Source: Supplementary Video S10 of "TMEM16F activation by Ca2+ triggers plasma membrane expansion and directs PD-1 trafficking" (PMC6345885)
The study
TMEM16F is a calcium-gated ion channel and phospholipid scramblase. The authors raise cytoplasmic calcium with the ionophore ionomycin in Jurkat T cells (a human T cell line), with or without TMEM16F, and follow the plasma membrane and the T cell co-receptor PD-1.

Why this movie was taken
It follows PD-1 in living cells lacking TMEM16F (CRISPR/Cas9 knockout); a separate movie shows wild-type cells. The cells over-express PD-1 fused to mCherry; the grey signal is this fusion protein, which can be at the surface and inside the cell. Imaged by super-resolution structured illumination microscopy (SR-SIM) at 37 °C. Ionomycin was added at the edge of the coverslip 10 s before the video starts, so there is no untreated period. Single panel, one main cell with parts of neighbours at the edges. The printed clock runs from 0 to 190 s over 39 frames, about 5 s apart. Scale bar 10 µm according to the video legend (the related figure gives 5 µm, so the size is uncertain).

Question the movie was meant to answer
Where is PD-1-mCherry in a cell without TMEM16F, and what, if anything, changes in its distribution and in the cell over the minutes after ionomycin?

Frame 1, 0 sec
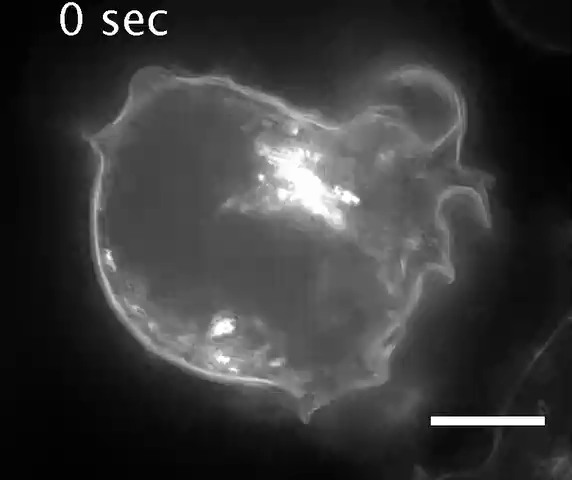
This Jurkat T cell carries PD-1, an inhibitory co-receptor that spans the plasma membrane once. How much of it sits at the surface depends on delivery from the secretory pathway, endocytosis, recycling and loss of membrane. Ionomycin carries calcium into the cytoplasm, where it would normally open TMEM16F and let phospholipids such as phosphatidylserine cross between the membrane leaflets. Without TMEM16F that response is missing, so the movie asks what calcium does to the membrane through other routes: PD-1 could stay at the surface, be internalised or leave in shed membrane.

For now, PD-1-mCherry occupies two main pools. One lines the plasma membrane as a thin, nearly continuous rim. The other is a very bright, irregular cluster deep in the cell, probably Golgi and recycling endosomes filled by over-expression, with smaller compartments beneath the membrane on the far side. The large, dim, smooth area between them is probably the nucleus.

The surface has spare membrane: one side bears curved folds and a large, rounded, cup-like projection, while small points and a bleb interrupt the rest. Ionomycin was added 10 s earlier at the coverslip edge, so whether calcium has already risen, or shaped these folds, cannot be judged.

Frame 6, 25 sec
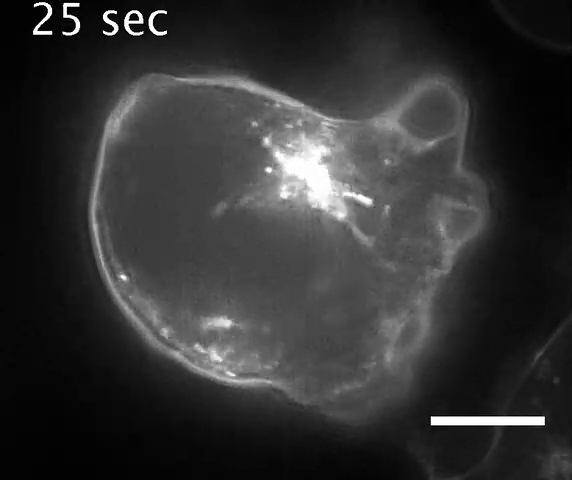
The T cell is folding its surface ruffles back onto itself, trapping pockets along the folded side, while PD-1 stays in both main pools. The large cup narrows into a nearly complete ring whose outer side shows two parallel PD-1-lined membranes, as expected of a thin sheet wrapped around fluid. The hooked fold curls back onto the surface by 10 to 15 s and encloses a second pocket. Further down, a sheet lying outside the rim comes against it, and by 20 s the two enclose a narrow, lens-shaped third pocket. On the smoother side, the pointed projection bends over by 10 s and lies flat against the rim by 15 s, leaving a thickened, PD-1-rich stretch. The point at the lower edge merges by 25 s with a broad, faint lobe that was beside it from the start.

This resembles the ruffle closure of macropinocytosis, though one optical section cannot show whether any pocket is sealed. Calcium may help: other T cells resorb microvilli within seconds when ERM proteins, which tie membrane to actin, are dephosphorylated (PMC7516127). Whether calcium does that here is a guess, and spontaneous ruffling remains possible.

Inside, puncta and tubules around the bright cluster shift, suggesting active endosomal or Golgi traffic. The rim shows no clear loss of PD-1.

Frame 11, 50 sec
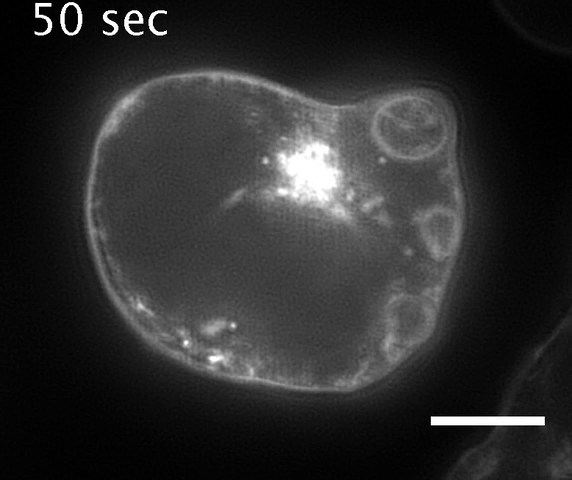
The T cell appears to be taking surface membrane inward, carrying PD-1 with it. The ring-shaped fold at the upper corner pulls away from the outer rim and by 40 to 50 s is a rounded, PD-1-lined vacuole with its own wall, with further membrane inside from 40 s. The hooked fold rounds into a crisp ring by 35 s, then sinks beneath the rim and loses its circular shape by 50 s. The lens-shaped pocket further down widens into a third, irregular compartment. Because all three grow out of folds already seen closing, large-scale uptake is favoured over blebbing, although any vacuole could still open to the outside above or below this section.

Meanwhile the lower lobe withdraws and the ruffled side becomes a smooth contour, as expected if spare membrane is being used up: the rim traced in section shortens by about 5% while the area inside barely changes. Raised calcium may drive this, since other cells lacking TMEM16F still undergo massive endocytosis when calcium rises (PMC8371123). In fibroblasts, however, that process puts membrane into vesicles just beneath the surface (PMC3839538), so these fold-derived vacuoles look more like macropinosomes, which form when ruffles close (PMC9630563). The inner membrane could be wall infoldings or enclosed vesicles.

PD-1 still lines the rim, so internalisation is partial. The central cluster's bright tubule shortens and breaks up, but the cluster is too bright to show whether it gains PD-1.

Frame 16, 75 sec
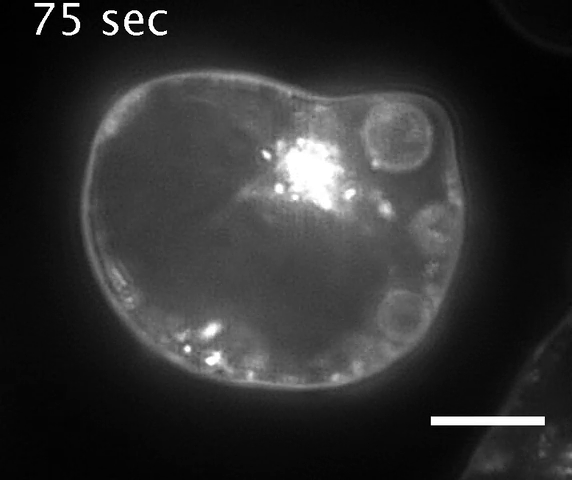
The T cell is turning its new inward pockets into rounded, PD-1-lined vacuoles. The largest moves deeper while keeping roughly its size, about a sixth of the cell's width, and the gap of cytoplasm beneath the rim grows by about a third. The strands inside it curl into a smaller inner ring at 60 s, then dissolve into a grainy haze by 65 to 75 s. The inner ring could be an enclosed vesicle or an infolded sheet that then breaks up, or the vacuole may have turned relative to the optical section. The middle compartment also shows membrane across its lumen at 60 s and loses its ring outline by 65 to 75 s, staying against the surface as a filled patch. The lower one changes from an irregular outline to a smooth ring. The deeper position strengthens the case for internalisation, though sealing remains unproven.

A small PD-1 punctum meets the largest vacuole and stays at its edge from 60 s. This could be endosome docking, but fusion is not visible.

Around the central cluster, tubules give way to discrete, bright puncta; calcium may promote this, but ordinary traffic or focus could too. PD-1 still lines the rim with no obvious shedding, yet the rim stands out about a fifth less above the interior than at 50 s. That fits some PD-1 leaving the surface, although a change in how the section cuts a rounding cell would look similar.

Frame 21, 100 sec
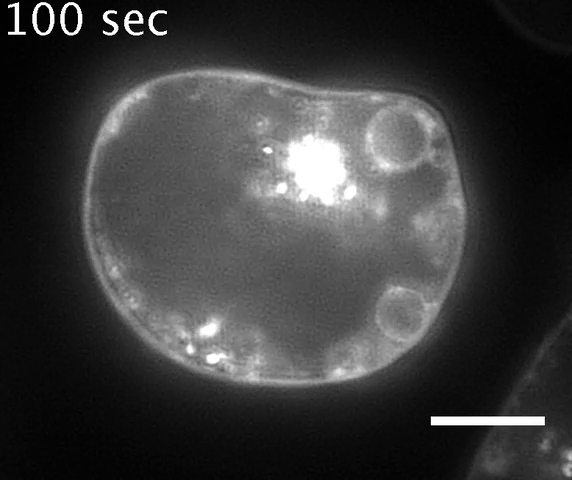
The T cell is reorganising its internalised membrane. From 85 s the haze inside the largest vacuole withdraws toward its outer side, whose wall looks interrupted at 90 s, and by 95 to 100 s a slightly smaller ring surrounds a clear lumen, with PD-1-rich patches crowded between it and the rim. The vacuole may be shedding membrane as tubules or vesicles, as maturing macropinosomes do in other immune cells (PMC9630563), but drift in depth could equally move an obliquely cut wall out of view. The docked punctum stays distinct to 90 s, then is lost in a thicker, beaded wall, so fusion is possible but not shown.

The lower vacuole nearly keeps its size as its wall sharpens, and PD-1-bearing membrane still links it to the rim, so it may not have separated. The middle compartment remains a blurred patch without a ring, through collapse or a change of focus.

The central cluster looks more compact, and a tiny ring-shaped compartment appears nearby by 90 s, either a swollen endosome or a defocused punctum. The rim remains continuous without visible shedding. The interior brightens in steps at 85 and 100 s, but the rim and the neighbouring cell brighten with it, so this is display rescaling and does not show PD-1 moving inward.

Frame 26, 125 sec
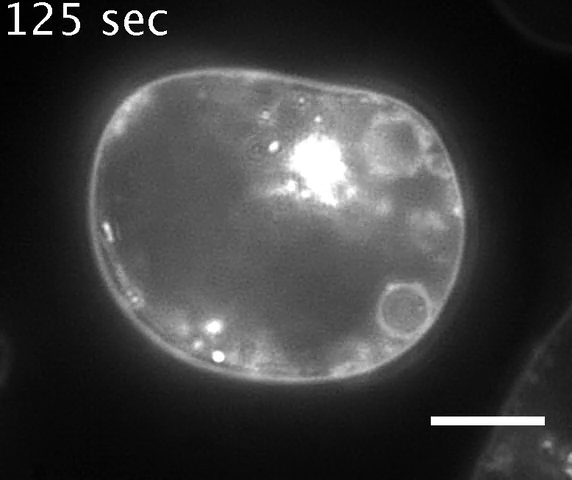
The T cell is rounding up while keeping its internalised membrane. The shallow dent between the central cluster and the large vacuole flattens steadily, and the opposite side draws in slightly. The area of the cell in this section falls by about 3%, so in-plane swelling does not explain the smoother outline. Calcium-driven cortical contraction could, as could volume moving out of the section.

The largest vacuole persists, but from 110 s its inner wall broadens and haze covers much of the lumen that had just cleared. This weakens my earlier idea of membrane shedding and favours a curved wall shifting through the optical section. A punctum is again distinct at the same part of its edge from 105 to 120 s; if it is the one that docked earlier, it had not fused. Between the vacuole and the rim, PD-1-bearing membrane now outlines small, dark pockets, perhaps smaller vacuoles or remaining infoldings. The lower vacuole stays sharp and round and lies against the rim, so separation is still unproven. The middle compartment appears as small, rounded patches at 110 to 115 s, then blurs again.

Puncta keep shifting around the cluster, and an elongated compartment becomes distinct beneath the opposite rim from 115 s. PD-1 still lines a continuous surface, without visible shedding.

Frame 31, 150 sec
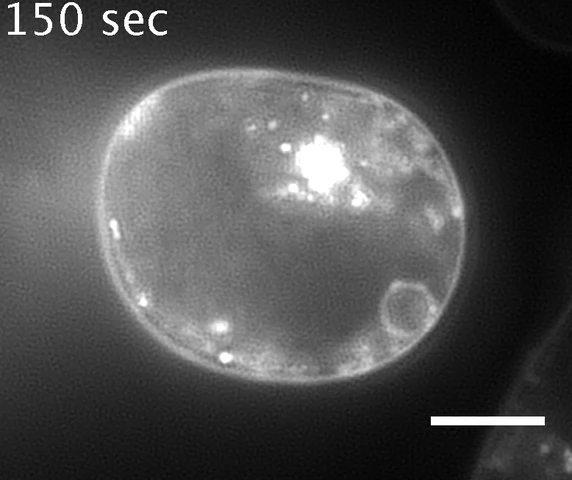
The T cell continues to round up, and its largest vacuole is losing its form. The side opposite the vacuoles draws in gradually, carrying the compartments beneath it, while the old dent becomes almost smoothly convex. This still fits cortical contraction or redistribution of volume out of the section.

Haze fills the large vacuole by 135 s, and from 140 s only irregular, PD-1-bearing patches remain. It may be collapsing, fragmenting or merging with endosomes, but drift out of the optical section remains plausible. The lower vacuole persists beside the rim at nearly the same size, so the cell is not losing all its vacuoles together. A bright spot becomes clearer where it meets the rim, possibly a docked endosome or a remaining membrane link.

Puncta keep redistributing around the central cluster, with one brightening at its edge by 145 s. PD-1 still lines the surface without visible shedding; the broad glow outside at 150 s is probably out-of-focus light, not released PD-1, and it makes brightness comparisons unreliable.

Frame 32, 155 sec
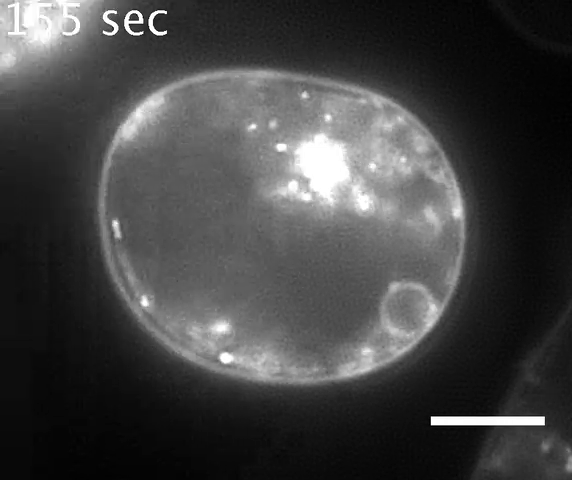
The T cell holds nearly steady over these 5 s: its outline barely changes, and PD-1 remains in a continuous surface rim, the central cluster and the lower vacuole. That vacuole keeps its size and its bright contact with the rim, so it is neither collapsing nor clearly moving inward.

The broad glow outside has largely gone, and a very bright object now lies at the field's edge beyond the cell. It is probably a neighbouring or loose PD-1-expressing cell drifting through. This supports out-of-focus light as the source of the glow and argues against PD-1 release from this cell.

With that haze reduced, a PD-1-rich patch stands out under the rim on the side away from the vacuoles. It is not new: PD-1-rich membrane has lined this stretch since the pointed projection collapsed there in the first 25 s, so it is probably a reserve of folded or internalised membrane left from that collapse. It stands out more than at 145 s, perhaps because more membrane is gathering as this side draws in, though stray light from the passing object may add to it. Small puncta also appear where the largest vacuole had been, which fits its fragmentation or ordinary endosome traffic, though clearer contrast alone could reveal them.

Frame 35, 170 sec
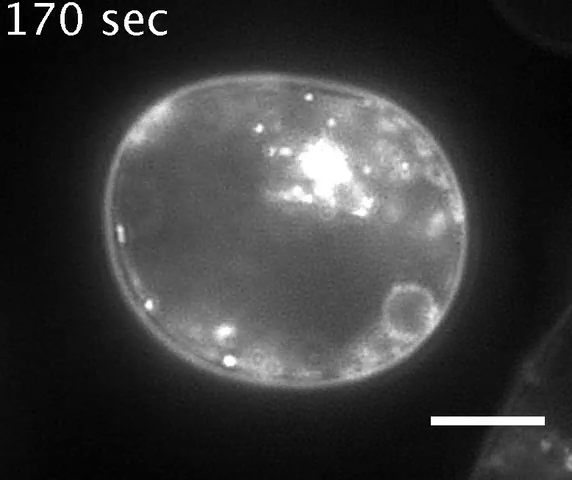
The T cell has largely settled at the surface, while its PD-1-bearing compartments keep moving inside. The outline and compartments shift together by a small amount, which is mostly whole-cell drift; the side away from the vacuoles draws in only slightly more, and the cell's area in section falls by about 1%, so rounding is now slow. The lower vacuole keeps its size and bright contact with the rim, suggesting little net membrane exchange, and the patch under the opposite rim also persists.

Around the central cluster, a single bright punctum is replaced by a close pair by 165 s. An endosome may have divided, or a second may have moved into the section beside it. Tiny rings also become visible beneath the cluster and near the lower rim from 160 s. They could be swollen endosomes, but the one near the lower rim has a dot at its centre, as a defocused punctum can have in SIM, so an optical origin is at least as likely.

PD-1 still lines a continuous surface with no visible shedding, even after the bright passing object has left.

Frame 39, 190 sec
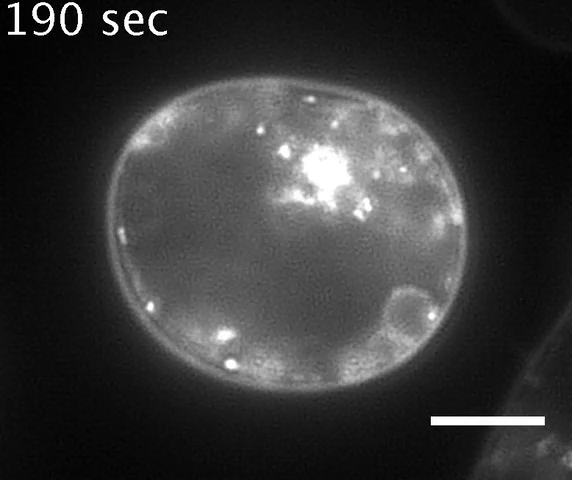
The T cell ends the movie rounded and nearly static at its surface, with PD-1 still lining a continuous rim and no visible shedding. Over 190 s, ionomycin treatment without TMEM16F has therefore accompanied loss of surface folds and probable partial internalisation, not wholesale PD-1 loss. Calcium itself is not imaged, and without an untreated period ionomycin's share is unproven.

Inside, endosomal traffic continues. The close pair beside the central cluster becomes one larger punctum by 175 s and stays so, through fusion or overlap; this weakens my suggestion that an endosome had divided. The cluster's lower edge separates into discrete puncta by 185 s, while the tiny ring beneath it is lost from 175 s, so it was probably transient or out of focus.

The lower vacuole keeps its size, but its bright contact sharpens into a distinct punctum, favouring a docked endosome over a membrane link. The patch under the opposite rim surrounds a small, dark pocket from 175 s. Because the patch marks where the early projection collapsed, this could be another vacuole made from folded membrane, or one that has only now come into the section.

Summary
PD-1 reaches the T cell surface through the secretory pathway and leaves by endocytosis or membrane loss. Calcium would normally also open TMEM16F and scramble phospholipids, but this cell lacks it.

At 0 s, PD-1 lines a folded plasma membrane and fills a bright central cluster, probably Golgi and recycling endosomes. By 20 to 25 s, folds curl back and enclose three pockets, and by 50 s PD-1-lined vacuoles lie beneath a much smoother surface. This is best explained by ruffles closing around fluid, as in macropinocytosis, with calcium-triggered endocytosis possible alongside, although sealing from the outside was never shown.

The largest vacuole moves inward by 75 s and loses its outline between 135 and 150 s, through fragmentation, fusion or drift out of the section. The middle one loses its ring by 75 s. The lower one becomes a smooth ring and lasts to 190 s. The cell rounds, its dent disappearing after 100 s, while its area in section falls by about 8% from 75 to 190 s, so it does not swell in this plane. Bright puncta become more distinct around the cluster. PD-1 still lines a continuous rim at 190 s, with no visible shedding.

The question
The movie answers this partly. Without TMEM16F, PD-1 is at the plasma membrane and in internal compartments throughout. Its distribution changes as folded, PD-1-bearing surface gives way to vacuoles: compare 0 with 50 s, then 125 and 190 s. The cell also loses its folds and rounds up. Internalisation is therefore likely but incomplete, since the rim persists. The rim also stands out less above the interior between 50 and 100 s, which fits some PD-1 leaving it but could reflect how the section cuts a rounding cell.

In the companion wild-type movie, the cell instead puts out PD-1-lined blebs from about 70 s, and PD-1-bearing haze and particles gather outside it. Nothing comparable leaves the cell here, which fits TMEM16F favouring shedding over uptake. It is still one cell of each kind, with no untreated period, so ionomycin's share and the effect of TMEM16F loss cannot be assigned from these movies alone. Bleaching, changing display and a single optical plane prevent measuring how much surface PD-1 was lost. In other cells lacking TMEM16F, calcium also still triggers endocytosis (PMC8371123).

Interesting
Vacuoles form where folds had been. The three large ones arise on the folded side, near the central cluster. On the other side, the projection that collapses by 25 s leaves a lasting PD-1-rich patch, in which a small dark pocket appears at 175 s. Folds may therefore supply the membrane, rather than the cell's polarity alone directing uptake. The locations are clear; the cause is uncertain. Volume imaging from before ionomycin, with an actin marker, a centrosome marker and fluid dextran, would test this, and a membrane-impermeant quencher would show which vacuoles are sealed.

The vacuoles have different fates: the largest loses its outline by 150 s while the lower one persists. They may mature differently, perhaps through endosome fusion, as the punctum at the lower vacuole at 190 s hints. Against that, a punctum is still distinct beside the largest vacuole at 120 s. I am only moderately sure that the fates differ, because focus could contribute. Fast z-stacks with Rab5, Rab7 and PI3P markers would help.

The central cluster's tubules give way to puncta, from 50 to 75 s onward. Calcium may vesiculate recycling membranes, but ordinary traffic or focus could look similar, so confidence is low. Golgi and Rab11 markers, with calcium-free and vehicle controls, would distinguish these.

The bar is probably 5 µm: with 10 µm this cell would be about 31 µm across in section, whereas Jurkat cells in the paper's dye movie are about 15 µm. The largest vacuole would then be about 3 µm wide.

